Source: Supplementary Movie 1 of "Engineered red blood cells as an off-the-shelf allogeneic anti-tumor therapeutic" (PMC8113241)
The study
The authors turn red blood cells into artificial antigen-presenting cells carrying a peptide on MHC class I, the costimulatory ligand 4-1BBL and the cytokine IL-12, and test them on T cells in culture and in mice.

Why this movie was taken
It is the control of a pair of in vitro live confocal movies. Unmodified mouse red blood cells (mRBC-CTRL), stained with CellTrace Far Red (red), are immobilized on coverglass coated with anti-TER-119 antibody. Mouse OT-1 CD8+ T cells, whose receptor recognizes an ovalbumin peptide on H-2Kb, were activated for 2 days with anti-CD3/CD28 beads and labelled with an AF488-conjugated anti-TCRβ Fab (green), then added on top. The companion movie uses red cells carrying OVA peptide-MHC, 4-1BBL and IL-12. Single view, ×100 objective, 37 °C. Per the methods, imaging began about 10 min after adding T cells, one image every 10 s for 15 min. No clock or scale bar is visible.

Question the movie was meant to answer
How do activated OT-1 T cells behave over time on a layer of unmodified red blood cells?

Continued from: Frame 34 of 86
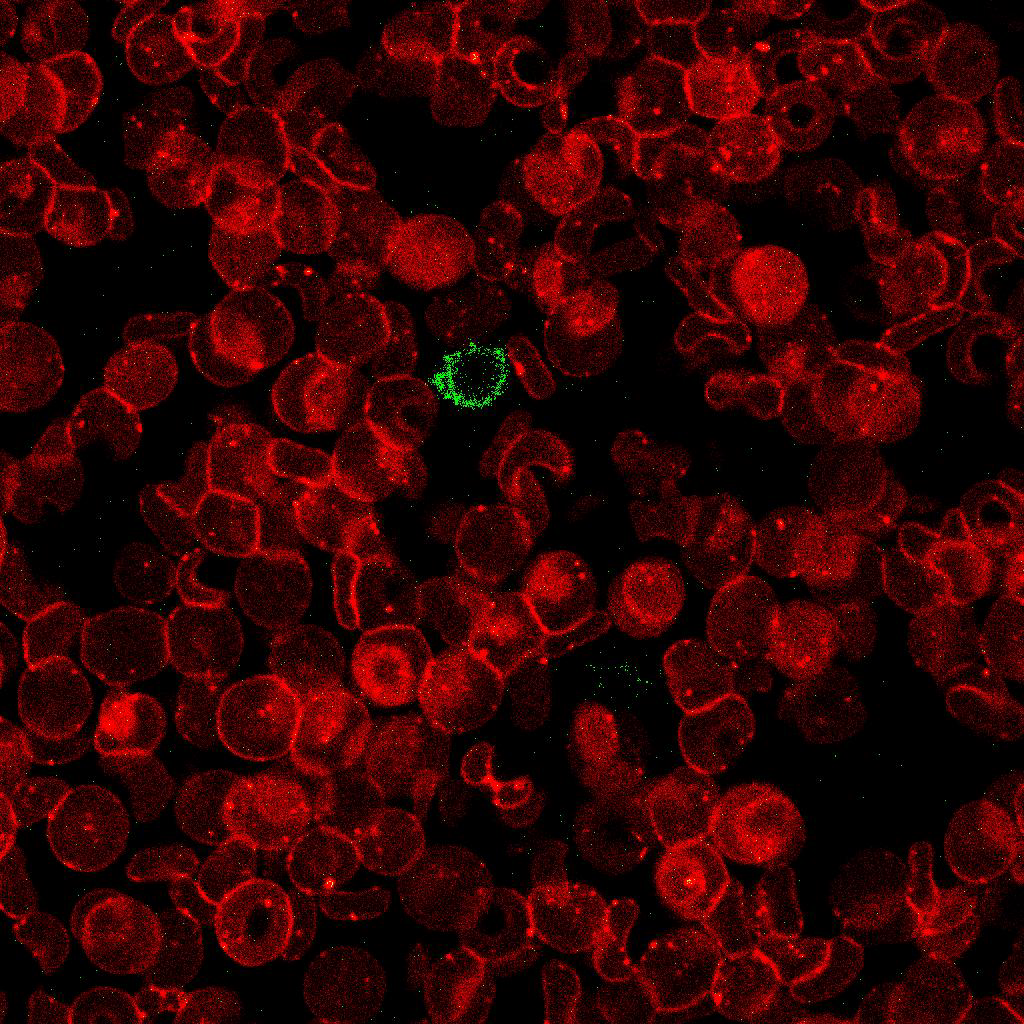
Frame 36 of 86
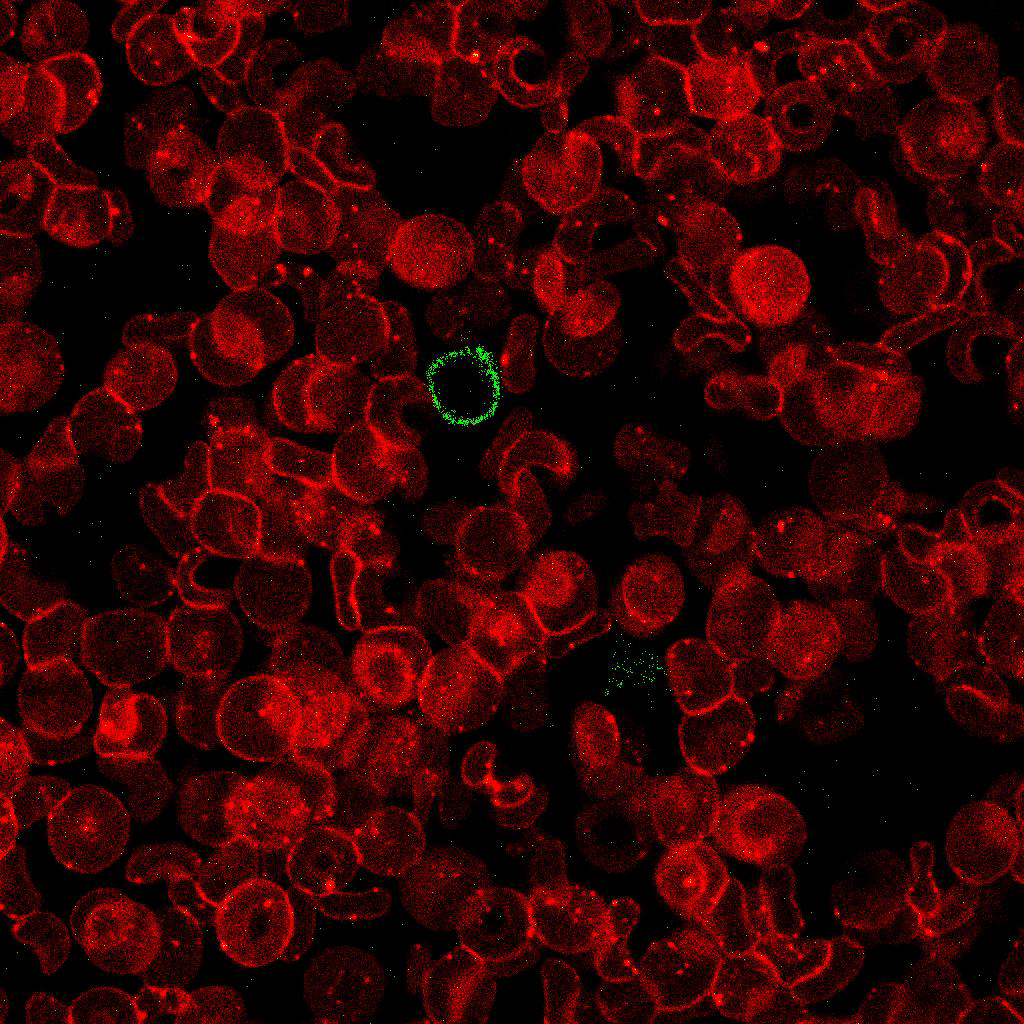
The T cell probably moves its body into the lobe instead of simply retracting it. Within 10 s the TCRβ-rich lobe merges into a rounder ring, and by 20 s the rim is thinner, cleaner and slightly angular. The lobed edge nearly holds its place while the opposite edge draws in, shifting the cell about a fifth of its diameter, as in a brief, small step of polarized movement. A slight focal change could also sharpen the rim.

The red cell on the lobe side goes from a dimpled disc to a cup open toward the T cell. Other red-cell outlines change in step, and this cell was already a cup before it appeared as a disc, so a focal shift explains its change better than pressing by the T cell. TCRβ does not concentrate there. Its denser clusters now lie near the upright adjoining red cell on the other side, without flattening, so neither neighbour shows a synapse.

The distant TCRβ speckle thins, then returns as a broader patch closer to a pair of red cells. This supports a second T cell whose surface grazes the section, but contact cannot be judged.

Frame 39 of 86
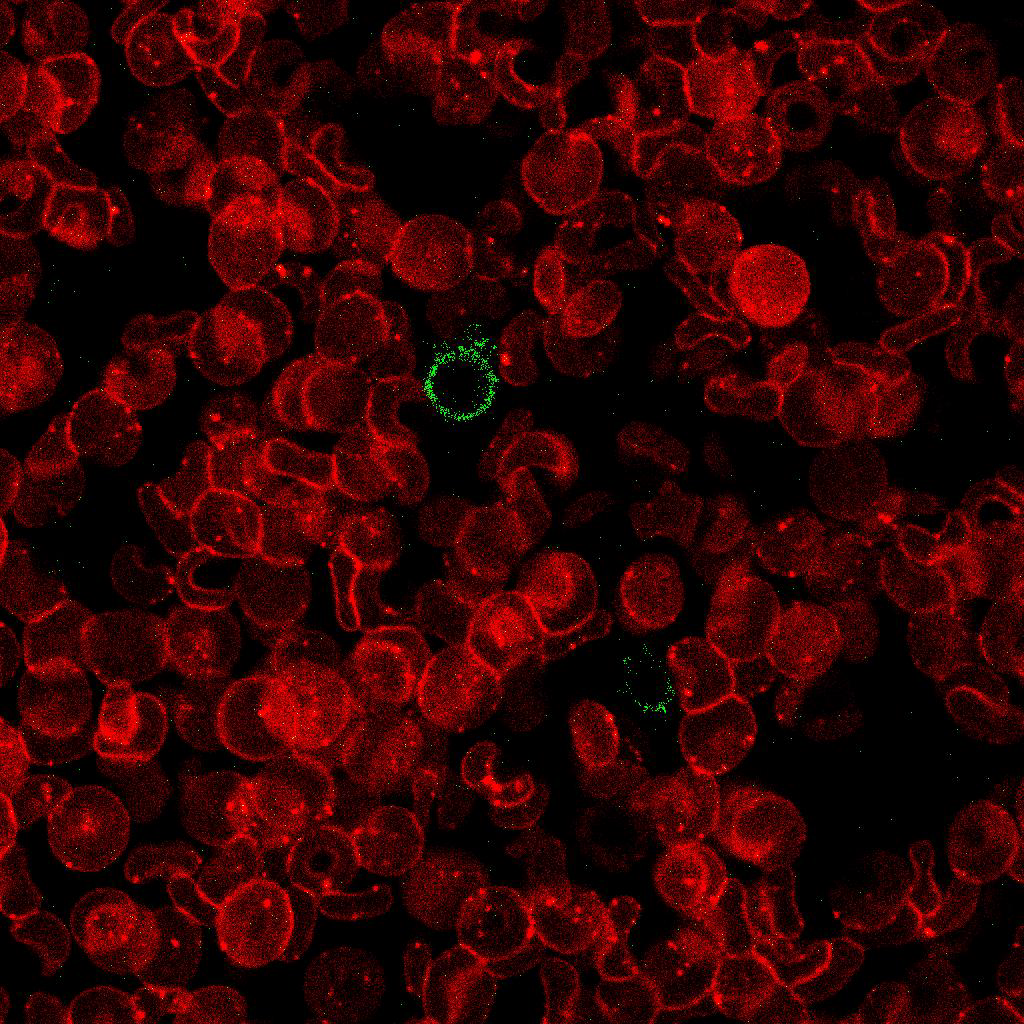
The T cell goes back to probing in place, so the small step I inferred last time did not continue into migration. Within 10 s it puts out a loose, TCRβ-speckled extension toward the faint red cell on one side. By 20 s that extension is gone from the section, with puncta beside the cup-shaped red cell and a small tip elsewhere. At 30 s a larger speckled lobe appears on the first side, near the upright neighbour too. The hollow body barely moves, so these are probably thin actin-driven ruffles or folds, although one protrusion could have swung out of the section and back. TCRβ in the lobe stays scattered and the cell does not flatten, which gives no sign of a synapse.

The distant speckle becomes a broken, hollow outline, strengthening the case for a second T cell, now cut deeper. It lies close to the red-cell pair, with brighter receptor mainly along its lower rim rather than along the whole facing border, so recognition is not evident.

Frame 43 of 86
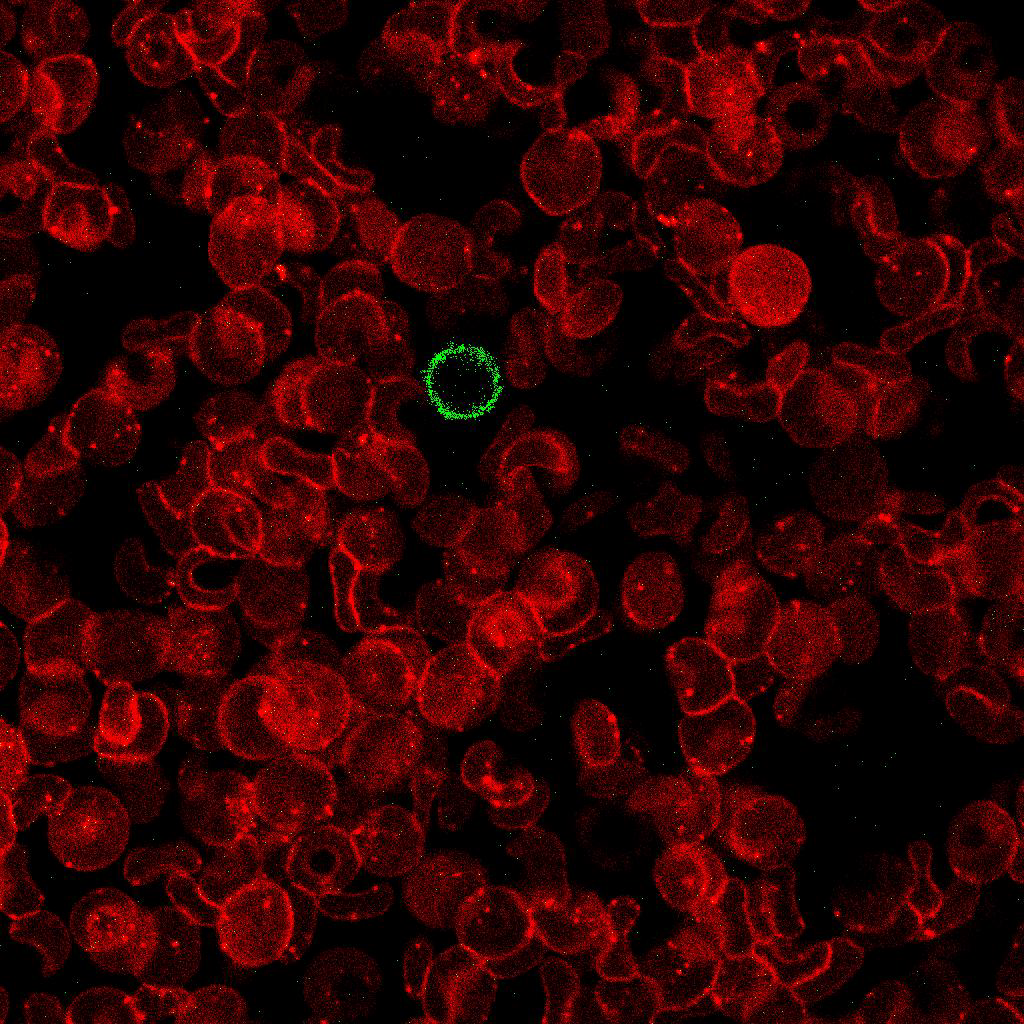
The T cell withdraws its speckled lobe and rounds up, while the second T cell leaves the section, so neither shows a lasting attachment. Within 10 s the lobe is replaced by a wider ring with a small TCRβ-rich nub near the cup-shaped red cell; that is gone 10 s later. The cell then stays a nearly round, hollow ring for 20 s, with receptor around the whole rim. This looks like a pause between protrusions, with cortical tension probably rounding the cell. Its rim comes close to the upright neighbour but stays convex and gathers no lasting TCRβ patch there. The cell hardly moves overall.

The second T cell's outline shrinks to a few puncta, then a small patch, and is gone by 30 s. The red-cell pair beside it holds its place, favouring loose contact or none; the T cell may have lifted or drifted away. Red-cell outlines change slightly across the field, so a modest focal drift could also have taken its grazing edge out of the section, a shift that the first T cell's equatorial ring would hardly register.

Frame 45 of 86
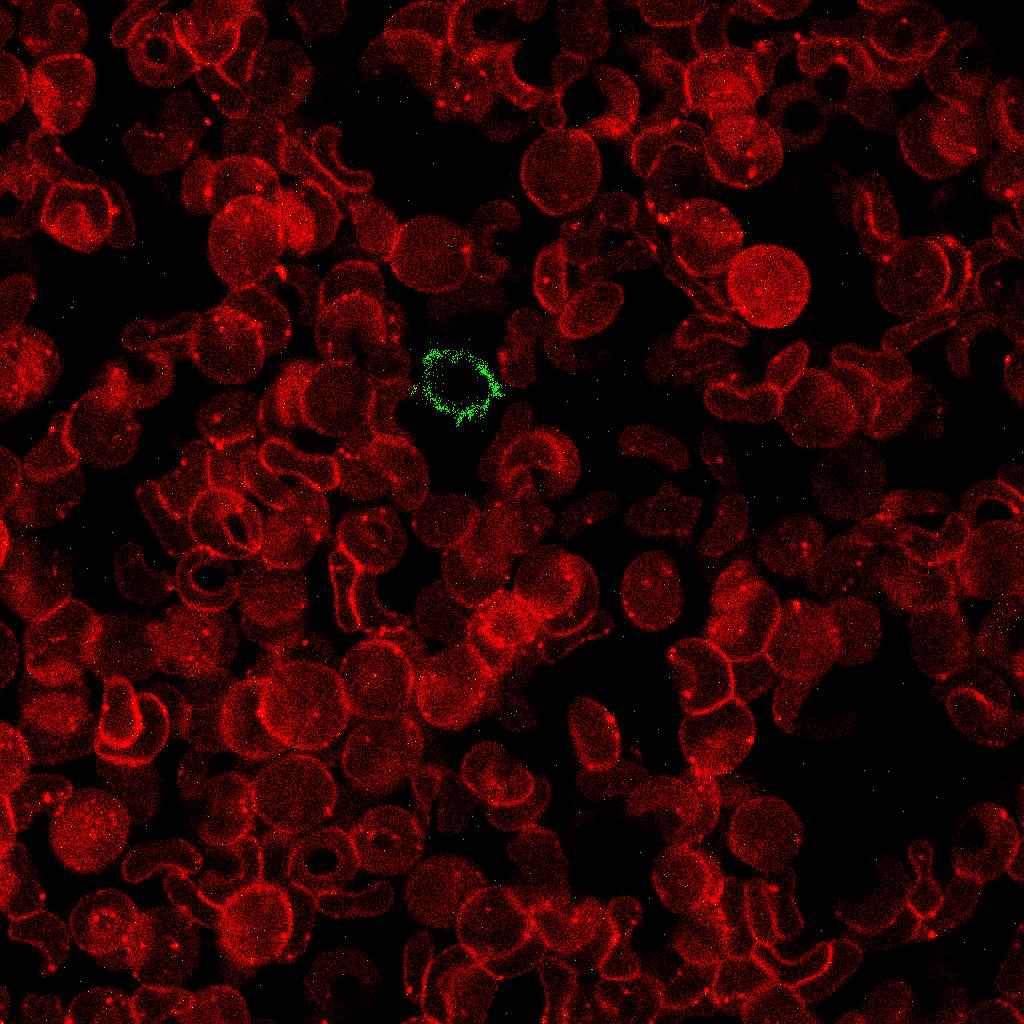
The T cell ends its rounded pause and resumes probing, so the quiet phase lasted only about 20 s. Within 10 s it pushes out a TCRβ-rich projection that touches or nearly touches the edge of the upright neighbour, while the rim beside it dips inward. Ten seconds later that projection is gone; a small tip points out lower on the same side, and shorter points appear around the rim. Extension, local indentation and retraction this fast fit actin-driven ruffling against a contractile cortex better than a fixed adhesion.

TCRβ is now denser along the side near the upright red cell and sparser on the opposite side. Folded membrane in the ruffles could produce this, and one image cannot show that receptor is anchored. The rim does not flatten and the cell's centre barely moves, so there is still no sign of a synapse or of migration. The second T cell does not return to the section.

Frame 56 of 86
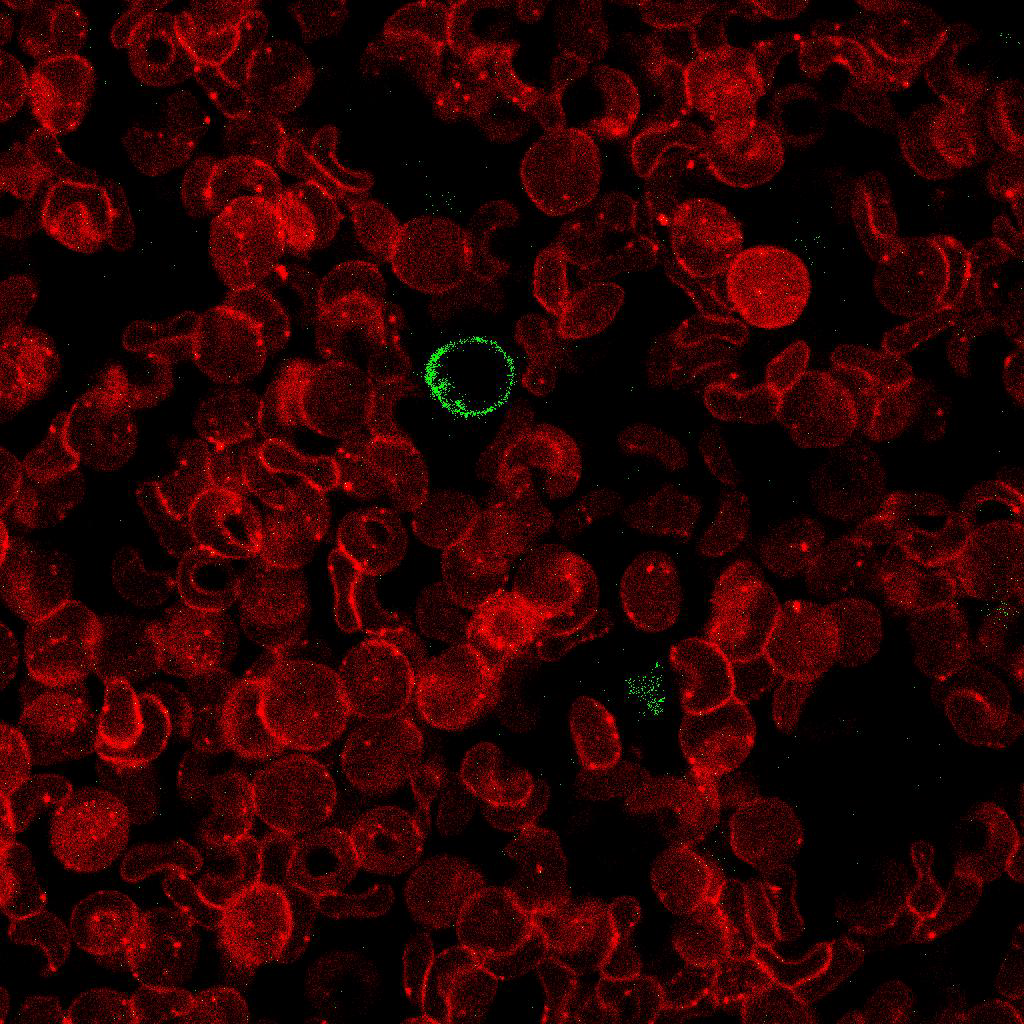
The T cell alternates between rounding up and probing, but its TCRβ now holds one asymmetry longer than before. It becomes a smooth ring by 20 s, then a smaller, speckled, protruding body by 40 s, and ends as a large, taut ring. From about 40 s, clusters at or just inside the rim stay mostly on the side away from the upright neighbour, and that flank ends densest. This could be recycling receptor near the microtubule-organizing centre, or folded membrane at a rear pole. The cell shifts slightly away from the dense flank, which fits weak polarity. The thin rim nearing the upright red cell stays convex without TCRβ enrichment, arguing against recognition there.

A TCRβ patch returns beside the red-cell pair in the last image, so the second T cell may have bobbed above the section, although a different cell is possible. From about 20 s, TCRβ speckle also recurs over one red cell at the field's edge, probably the surface of a further T cell lying above it; whether they touch cannot be judged in one plane. The red layer keeps its outlines throughout, so T cells moving into the section explain these appearances better than a focal shift.

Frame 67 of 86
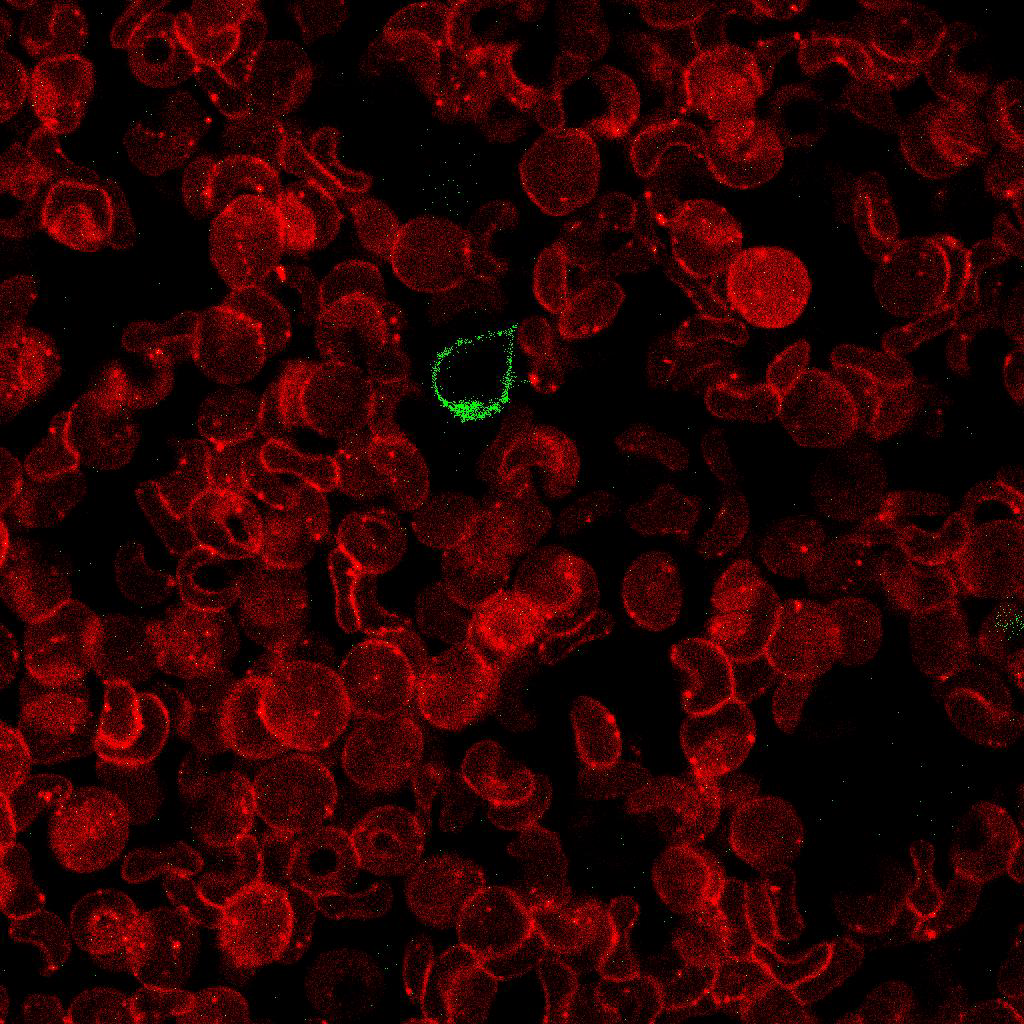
The T cell looks more polarized but still does not migrate or form a synapse. By 20 s it pushes out a hollow, membrane-bounded projection from its lower flank, with dense TCRβ across the base; this collapses to speckle by 40 s and is gone at 50 s. It could be a pressure-driven bleb or a brief uropod-like extension. A pointed tip then faces the upright red cell at 70 s, shrinks to a ruffle by 90 s, and ends as a longer tip that touches or nearly touches that cell, with a few puncta bridging the gap lower down.

TCRβ is densest at the opposite pole, having shifted along the rim from the earlier flank. That fits a mobile rear pole of folded membrane or recycling receptor; recognition would be expected to gather receptor at the contact instead. The cell's centre barely moves.

The patch beside the red-cell pair reaches toward one red cell's corner as a line of puncta at 10 s but is gone by 20 s, so any contact there was brief. TCRβ keeps recurring over the red cell at the field's edge, where another T cell probably lies above, and faint speckle comes and goes in a further gap.

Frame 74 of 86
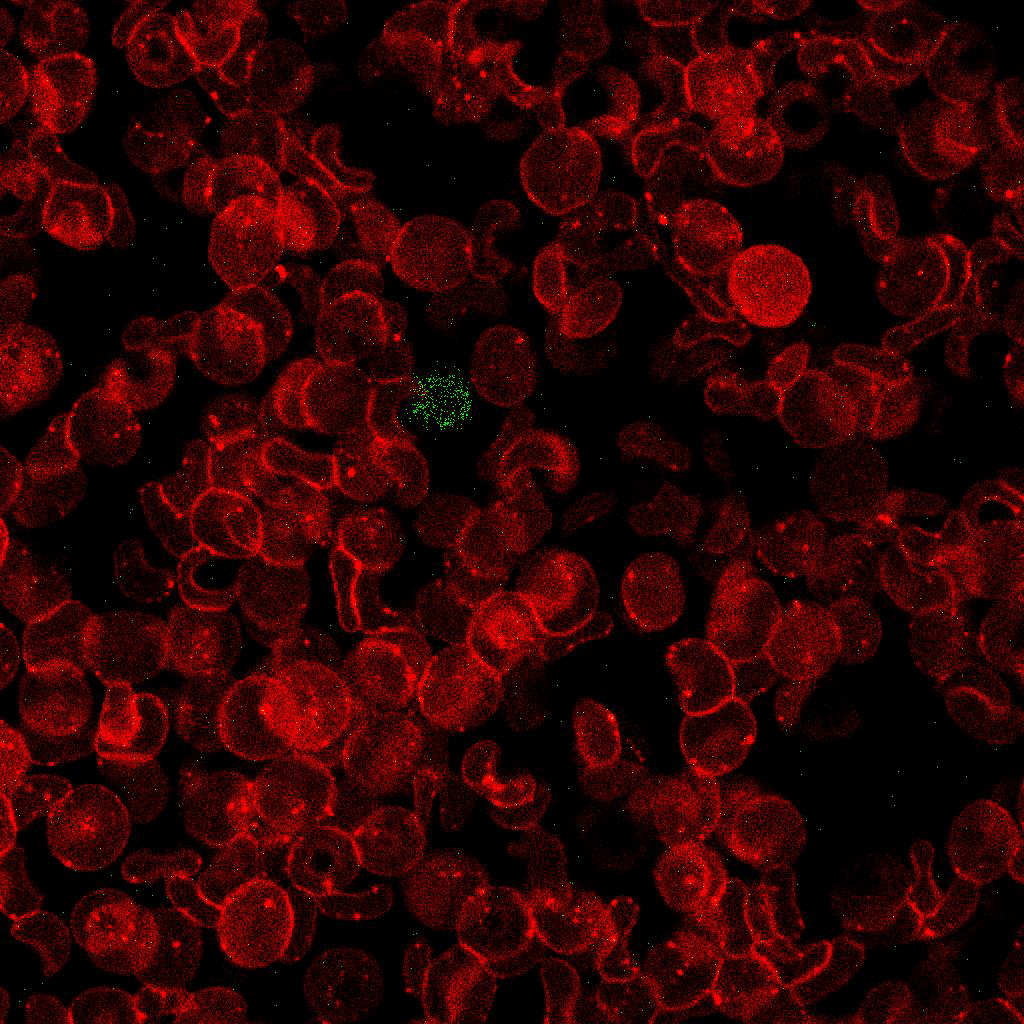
The T cell drops its contact with the upright red cell and relocates slightly, again without building a synapse. The tip retracts within 10 s and TCRβ spreads into an almost even ring by 20 s. Dense clusters then reappear just inside the rim at 40 s and shift to a small corner on the opposite lower flank by 60 s. Dispersal and re-forming this fast suggest folded membrane or recycling receptor rather than anchored receptor. Because the cell then shifts toward that dense flank, I should weaken my rear-pole reading.

Within the last 10 s the hollow ring becomes a smaller, faint speckle about half a cell diameter from its starting position. The section probably now grazes the cell's surface, since it rose, sank or rolled; a modest focal shift may contribute, as some red-cell outlines also change. The upright red cell turns broad and moves toward the vacated space. A weak adhesion could have pulled it, but it may simply have tipped on its tether, and TCRβ does not concentrate along that side.

